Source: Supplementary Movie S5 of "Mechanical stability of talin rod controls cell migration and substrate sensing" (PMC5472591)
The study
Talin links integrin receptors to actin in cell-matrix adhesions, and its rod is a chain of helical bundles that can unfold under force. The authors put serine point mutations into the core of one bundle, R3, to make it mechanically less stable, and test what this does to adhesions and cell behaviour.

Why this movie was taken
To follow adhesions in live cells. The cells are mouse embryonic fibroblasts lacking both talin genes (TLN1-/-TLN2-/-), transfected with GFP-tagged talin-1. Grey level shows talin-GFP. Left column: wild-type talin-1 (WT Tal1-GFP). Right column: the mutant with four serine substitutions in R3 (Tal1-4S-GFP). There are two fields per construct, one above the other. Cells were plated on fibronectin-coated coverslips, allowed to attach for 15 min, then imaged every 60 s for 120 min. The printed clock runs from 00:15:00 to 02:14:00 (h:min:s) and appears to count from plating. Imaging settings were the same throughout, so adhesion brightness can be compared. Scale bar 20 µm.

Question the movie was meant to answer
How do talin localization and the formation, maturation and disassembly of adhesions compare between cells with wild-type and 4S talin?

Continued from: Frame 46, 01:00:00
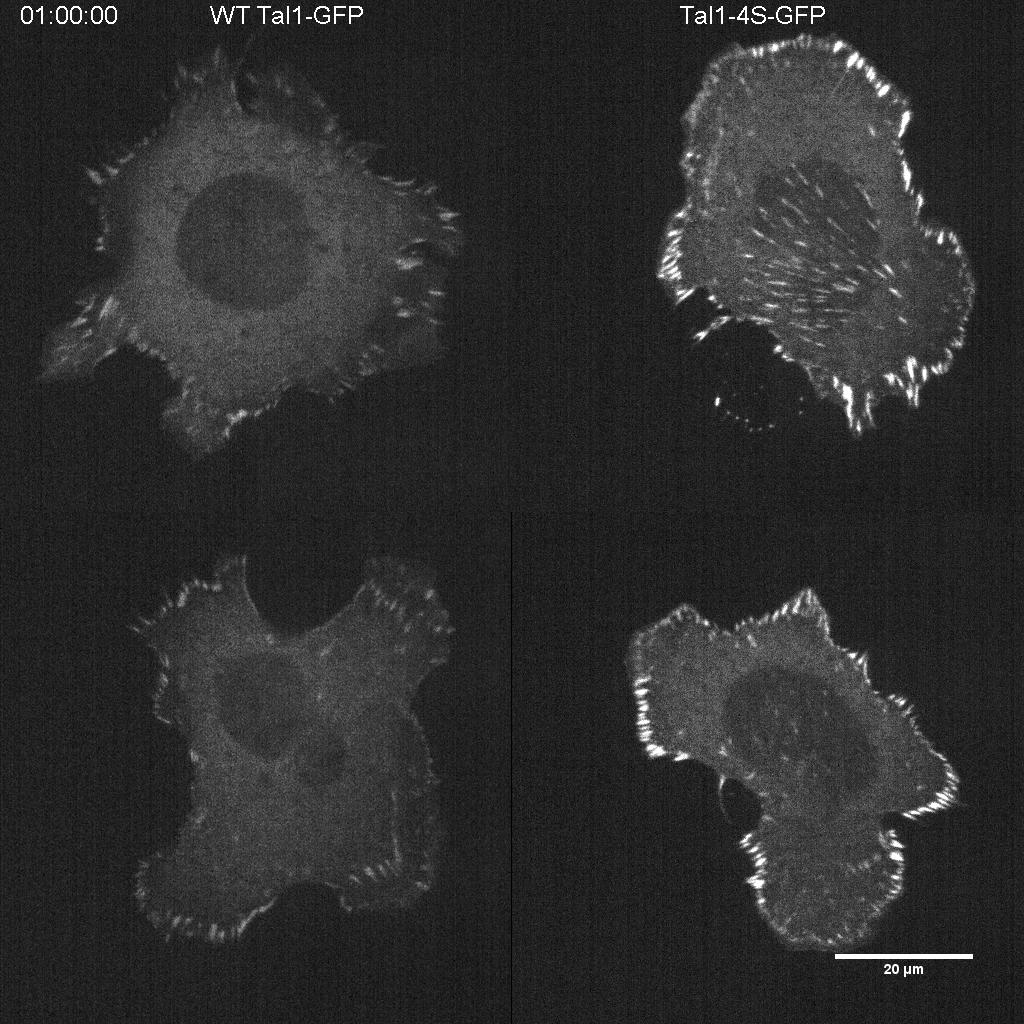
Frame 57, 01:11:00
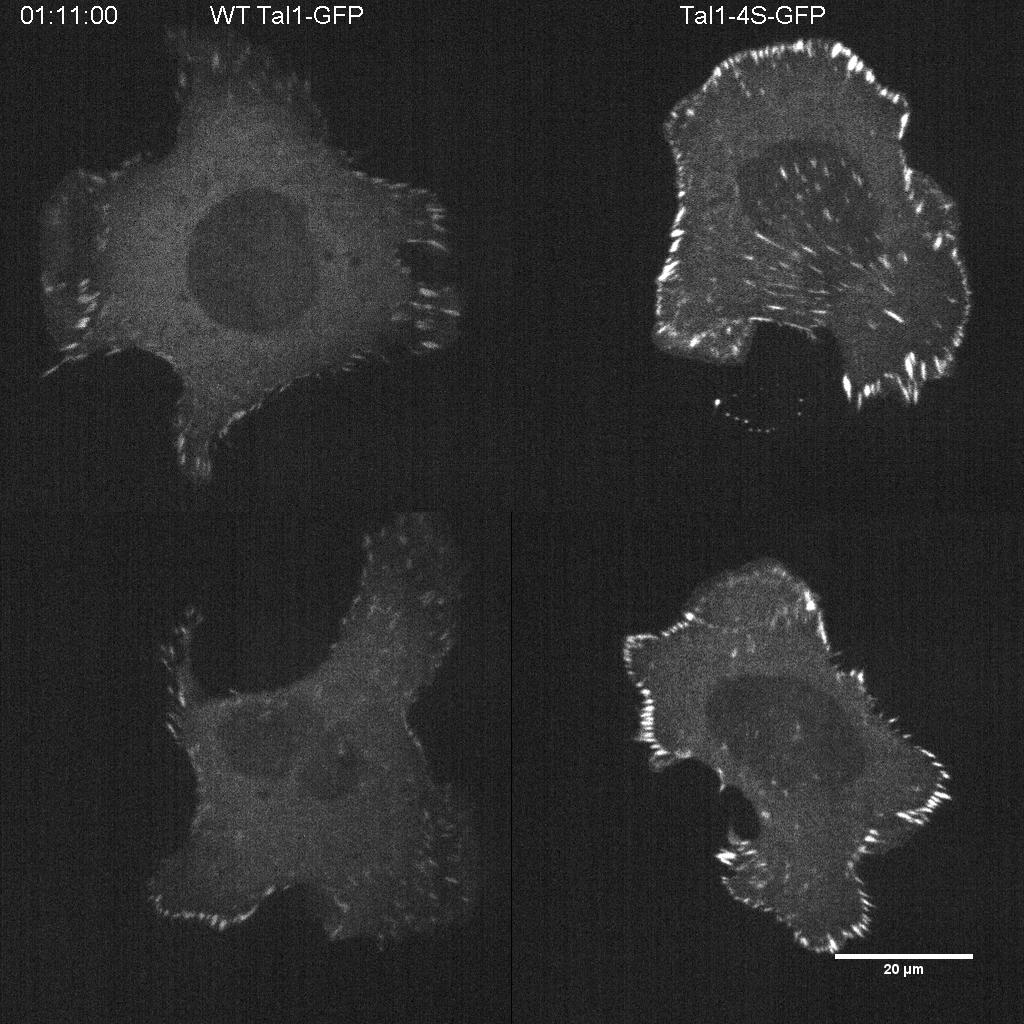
The cells now protrude from selected edges while the margins between them draw in. The wild-type cells become more branched. The lower one extends an arm at least 6 µm while its opposite corner collapses to a thin prong. Its broad flank lamella advances and the old edge-parallel adhesions behind it dissolve, leaving scattered small wild-type talin clusters. The upper cell fans out over the adhesions of one flank and narrows its tail, so talin clusters are probably being remade with each protrusion.

The upper 4S cell re-spreads from one side of the torn end, absorbing a tethered adhesion, while the neighbouring margin pulls inward into a deep arch and loses its edge adhesions. Arches between anchored points suggest cortical tension. Its sub-nuclear clusters persist, but many beneath the nucleus are now shorter and sparser, so this population also turns over, slowly. After about 1:05 the lower 4S cell bulges a new lamella roughly 7 µm beyond an adhesion row, which dims as it is passed, while its far lobe narrows.

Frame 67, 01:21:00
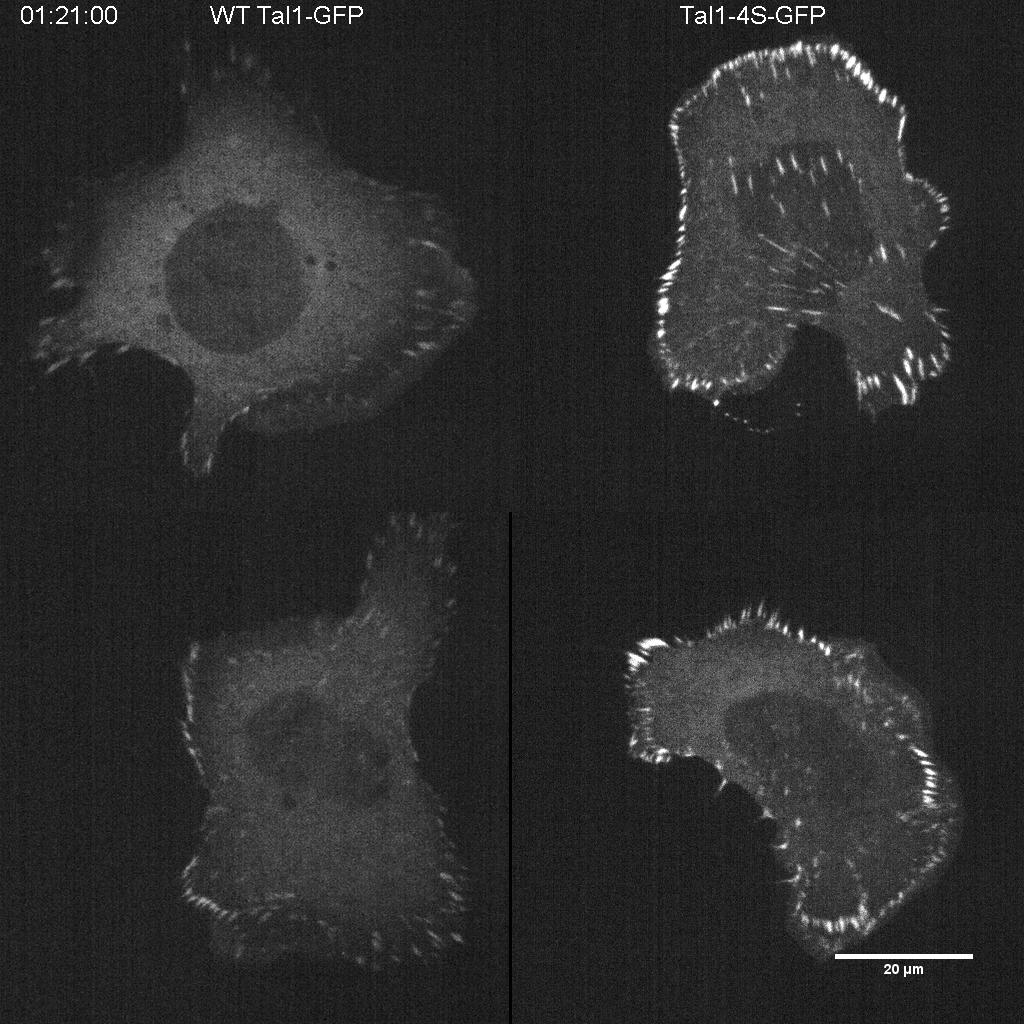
The lower 4S cell swaps its leading side, becoming a crescent. From about 1:13 a lamella fills the notch between two lobes on its outer flank, advancing up to 10 µm, while the opposite margin contracts inward and leaves thin, adhesion-tipped tethers. The recent end lobe gains a line of edge adhesions, then collapses about 7 µm between 1:19 and 1:21 to a spiky edge as a new lamella spreads beside it. No obvious talin-4S spots remain there, so these adhesions probably disassembled or slid in rather than tearing off.

The upper 4S cell re-spreads one torn lobe about 5 µm to its old footprint and lines it with adhesions. Beneath its nucleus the adhesions begin to change direction: the old streaks lying across the cell thin out, while clusters near the opposite side of the nucleus lengthen along the cell's long axis, and such streaks roughly double in number. Actin tension is probably turning toward that axis, so this population is being remade, not just surviving.

Wild-type cells also fill concave margins with broad lamellae: the lower one reincorporates its prong, while the upper one withdraws the opposite lamella. Their talin clusters stay dimmer and mostly peripheral, although a focus shift from about 1:16 probably adds to the fading in the upper one.

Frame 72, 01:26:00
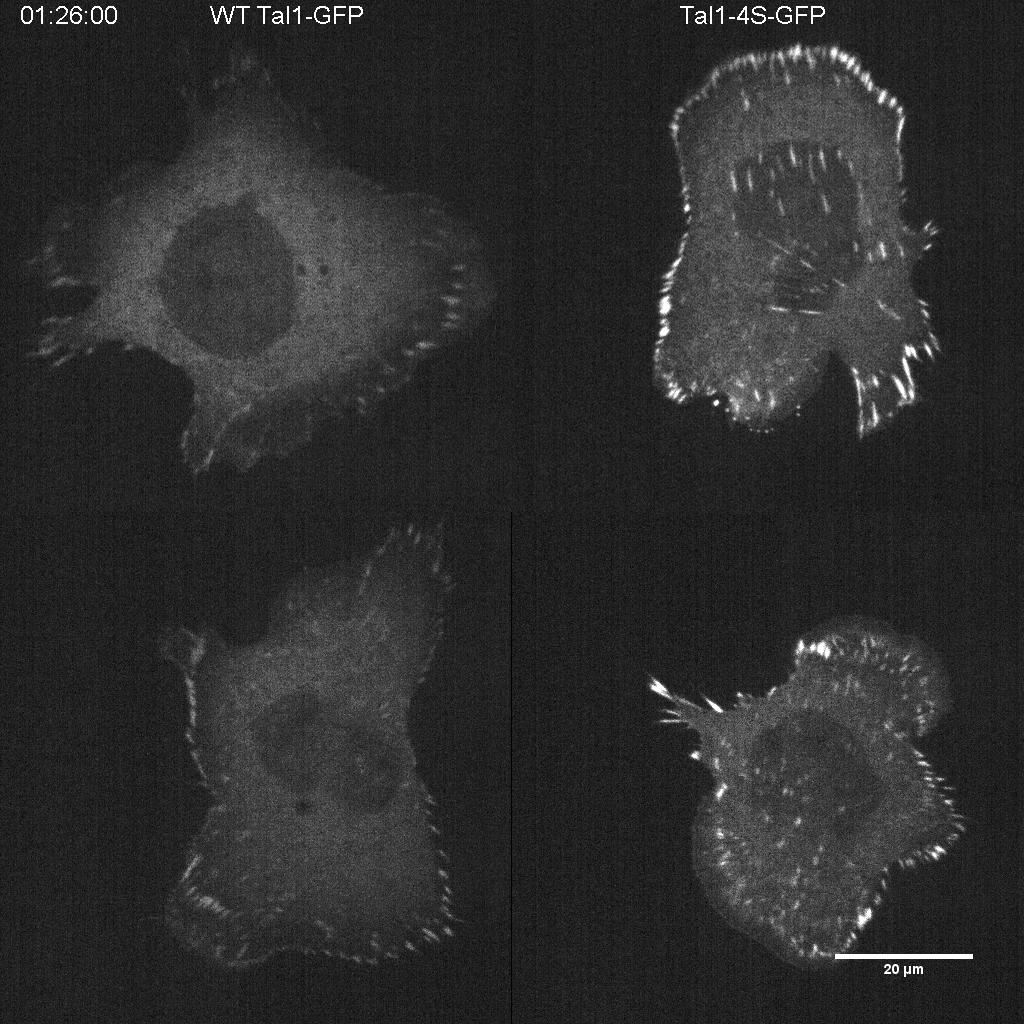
The lower 4S cell changes shape again, collapsing one lobe while a lamella fills its concave side by roughly 10 µm. The lobe narrows as its nucleus shifts away, and two strong talin-4S adhesions slide inward, one by roughly 10 µm in the last two minutes, stretching into streaks on tethers. Contraction probably drags the edge faster than these adhesions can disassemble. As the lamella passes the former margin, talin-4S clusters remain and multiply behind it, including puncta beneath the nucleus. The thinning I noted at 1:00 was therefore temporary: clusters away from the edge about double in these five minutes, partly because the cell spreads over edge adhesions that stay in place.

The upper 4S cell extends a lobe onto its torn footprint, reaching the fixed spots and seeding new adhesions behind the edge, while a small side lamella withdraws. Its sub-nuclear streaks along the long axis persist, while those lying across it keep fading. Both wild-type cells also advance lamellae beyond adhesion rows and fill notches, but leave few distinct clusters beneath the nucleus.

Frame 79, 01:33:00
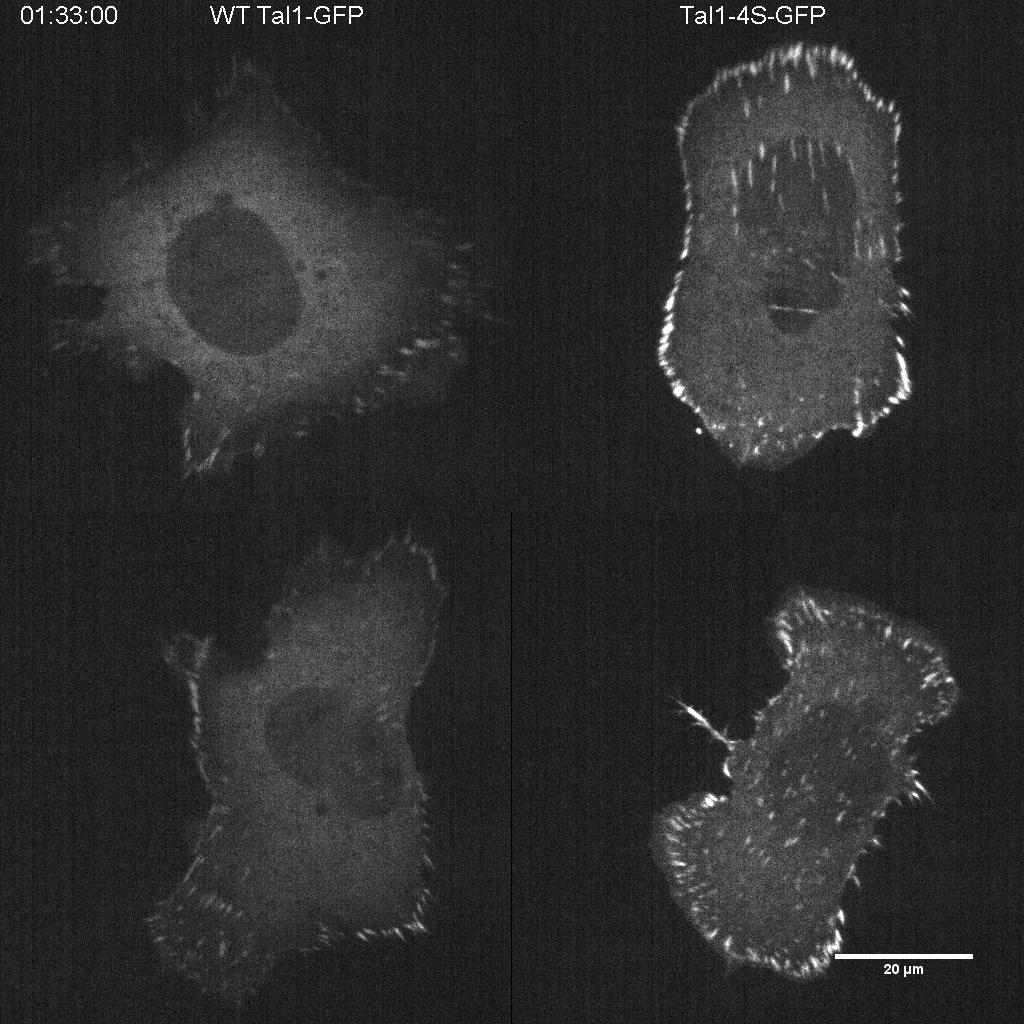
The lower 4S cell becomes an elongated, two-lobed cell, extending lamellae about 5-6 µm at both ends, and about 10 µm on one flank of its rear lobe, while its waist contracts. The narrowed lobe collapses within a minute to a single tether, which keeps bright talin-4S for at least six more minutes, so traction does not quickly release these integrin links. In contrast, the strong adhesions on the other lobe dissolve between about 1:29 and 1:31, once new ones form ahead of them, and the flank opposite the tether withdraws. Sub-nuclear clusters stay about as numerous but now mostly lie along the long axis, as expected if actin tension has realigned.

The upper 4S cell closes its notch by about 1:28, then spreads some 5 µm over the torn footprint and seeds small adhesions there. Nearly all its sub-nuclear streaks lying across the cell have now faded, while those along the long axis increase, so the population persists by replacement as much as by long-lived members.

The lower wild-type cell fills a new corner lobe with small talin puncta while neighbouring margins draw in. The upper one withdraws two lamellae; its adhesions remain slightly out of focus, which exaggerates their fading.

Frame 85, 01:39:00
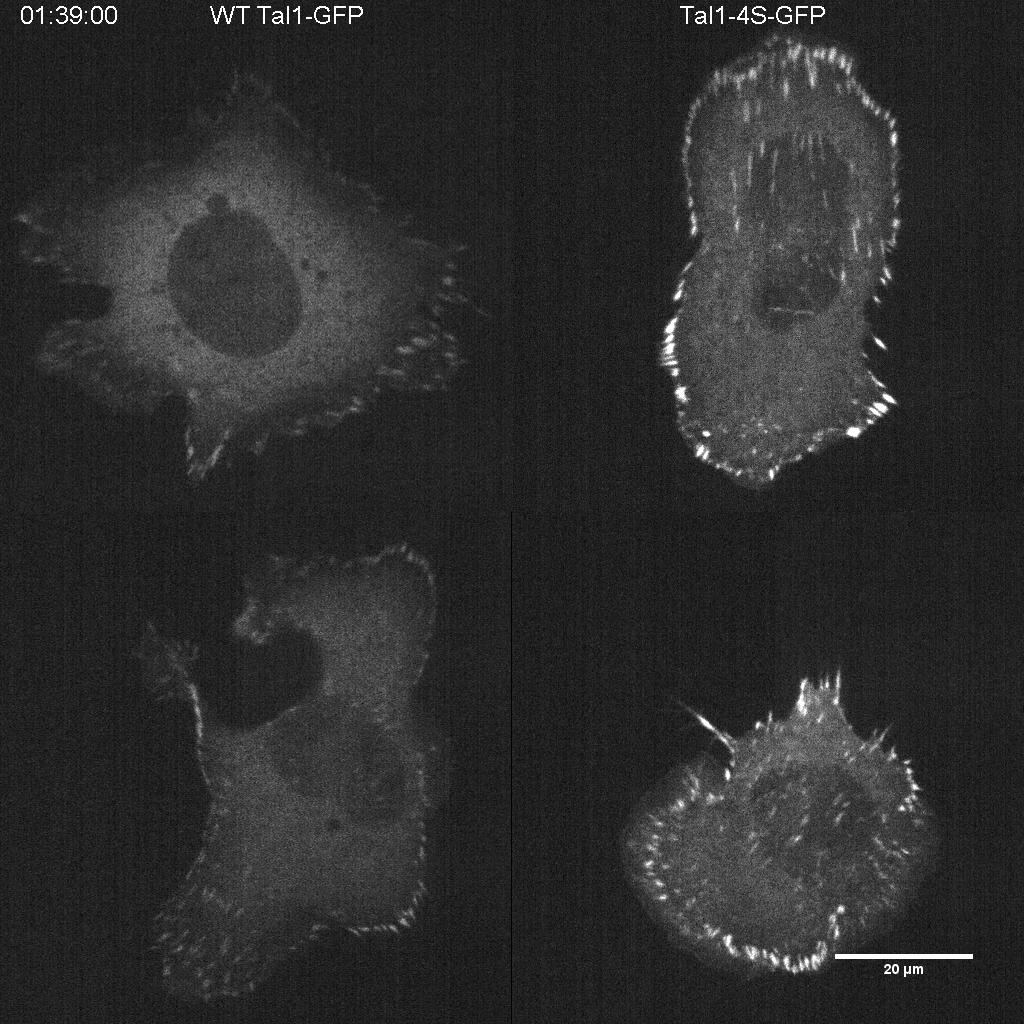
The lower 4S cell undoes the elongation I described, withdrawing one lobe while spreading at the other. The lobe loses its outer flank around 1:36-1:37, narrows to a neck, then its tip snaps back about 10 µm in the last minute, with strong adhesions gathered into parallel streaks at the stump. No clear talin-4S spots stay behind, so most of these links probably slid or disassembled; contraction seems to win once few adhesions share the load. Meanwhile a lamella fills the opposite notch by up to 10 µm and the nucleus follows. Oblique clusters lie beneath it, but many in the remaining lobe fade, while the old tether still holds.

The upper 4S cell narrows at its waist, pulling flank adhesions into slanted streaks, and advances its lower rim about 3 µm; its aligned sub-nuclear streaks persist.

The lower wild-type cell draws a shallow notch into a deep arch about 8 µm inward, isolating an arm edged by talin, so large retractions are not specific to 4S. The upper one re-extends its side lamellae.

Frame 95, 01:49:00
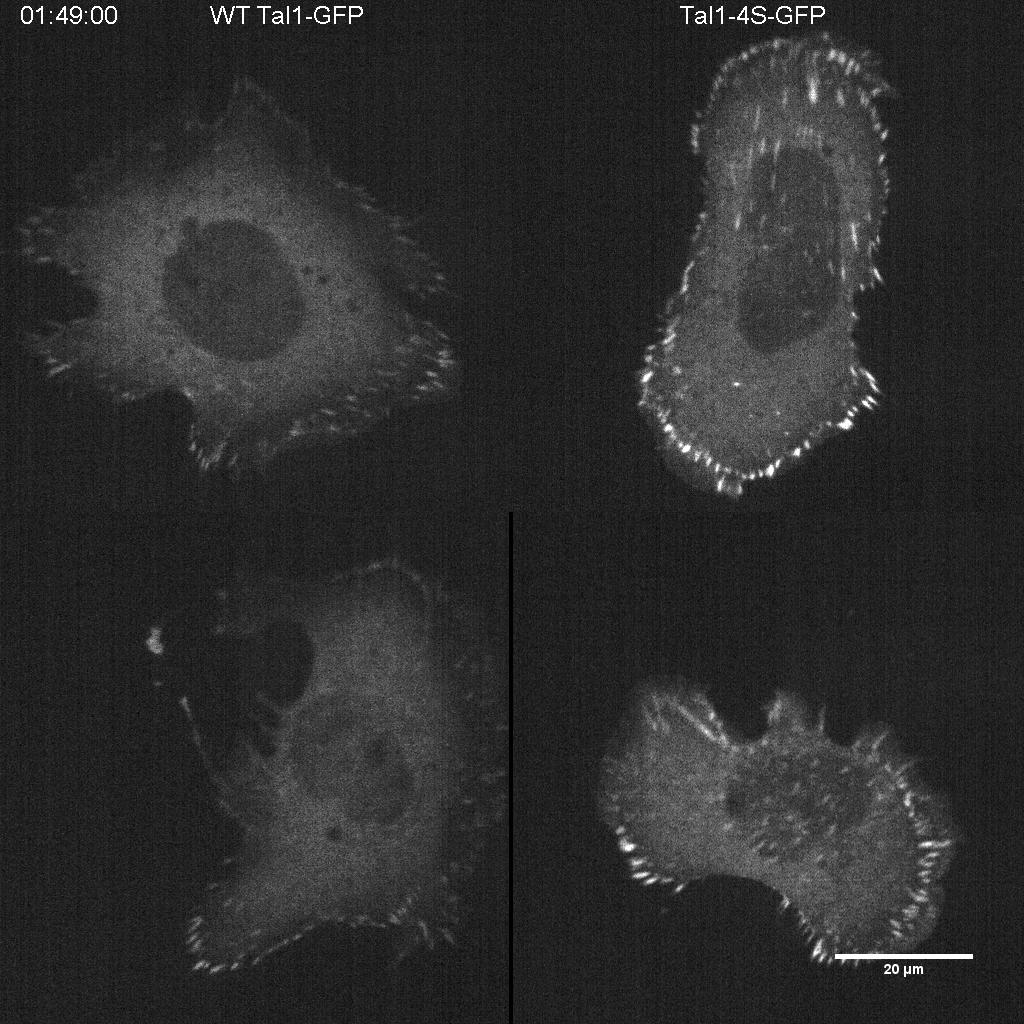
The lower wild-type cell tears itself free of its isolated arm while spreading a thin lamella roughly 9 µm from the opposite flank, where small adhesions are visible as focus returns. From about 1:41 the arm thins, becomes beaded by 1:46 and then breaks up, leaving a compact talin-bright knob at its old tip. Tension probably ruptured the arm and its remnant rounded up, so leaving attached material behind is not unique to 4S. Both lower cells are out of focus from about 1:42 to 1:47, but the broken arm is still broken when focus returns. Fine processes then reach back into the arch.

The lower 4S cell fully withdraws its stump by 1:41. A lamella later encloses its old tether, whose talin-4S streak has lasted over 20 min, while after about 1:46 the far margin contracts some 10 µm into an arch between adhesive lobes. Its obliquely aligned sub-nuclear clusters are plentiful at 1:49; their earlier dimming largely reflects defocus.

The upper 4S cell advances a rim about 3 µm past a strong flank cluster, which then disperses. The last sub-nuclear streaks lying across the cell disappear, leaving an only slightly smaller set along its long axis. The upper wild-type cell changes little.

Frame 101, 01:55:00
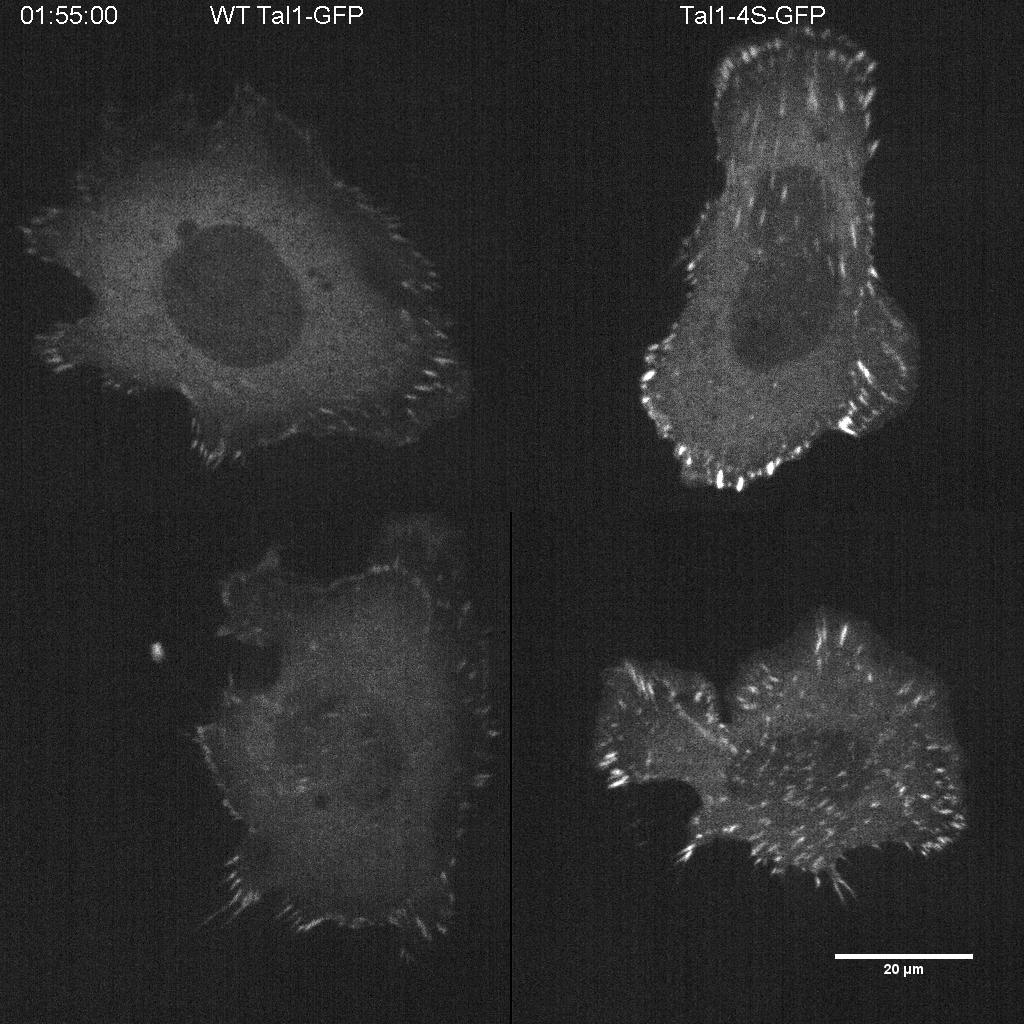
The lower 4S cell advances and retracts at the same time, swapping its attached area within six minutes. A lamella spreads up to about 9 µm from the notched flank, seeding talin-4S adhesions behind its edge, and another passes the outer adhesion row, which breaks up as new clusters form beyond it. On the opposite side the cell first fills its arch, then loses an end lobe by roughly 10 µm between 1:53 and 1:54 and opens a new notch, with strong adhesions left on tethers. Contraction probably overcomes those links as the cell's traction shifts. The old streak persists, and sub-nuclear clusters multiply, roughly doubling, though the last recovery of focus contributes.

The upper 4S cell pushes a side lamella about 5 µm past a strong cluster while its upper half narrows. Its streaks now lie mainly between nucleus and upper end.

The lower wild-type cell refills its arch and withdraws a corner. Faint clusters now appear under its nucleus, perhaps aided by focus, so central adhesions are not exclusive to 4S, only more abundant.

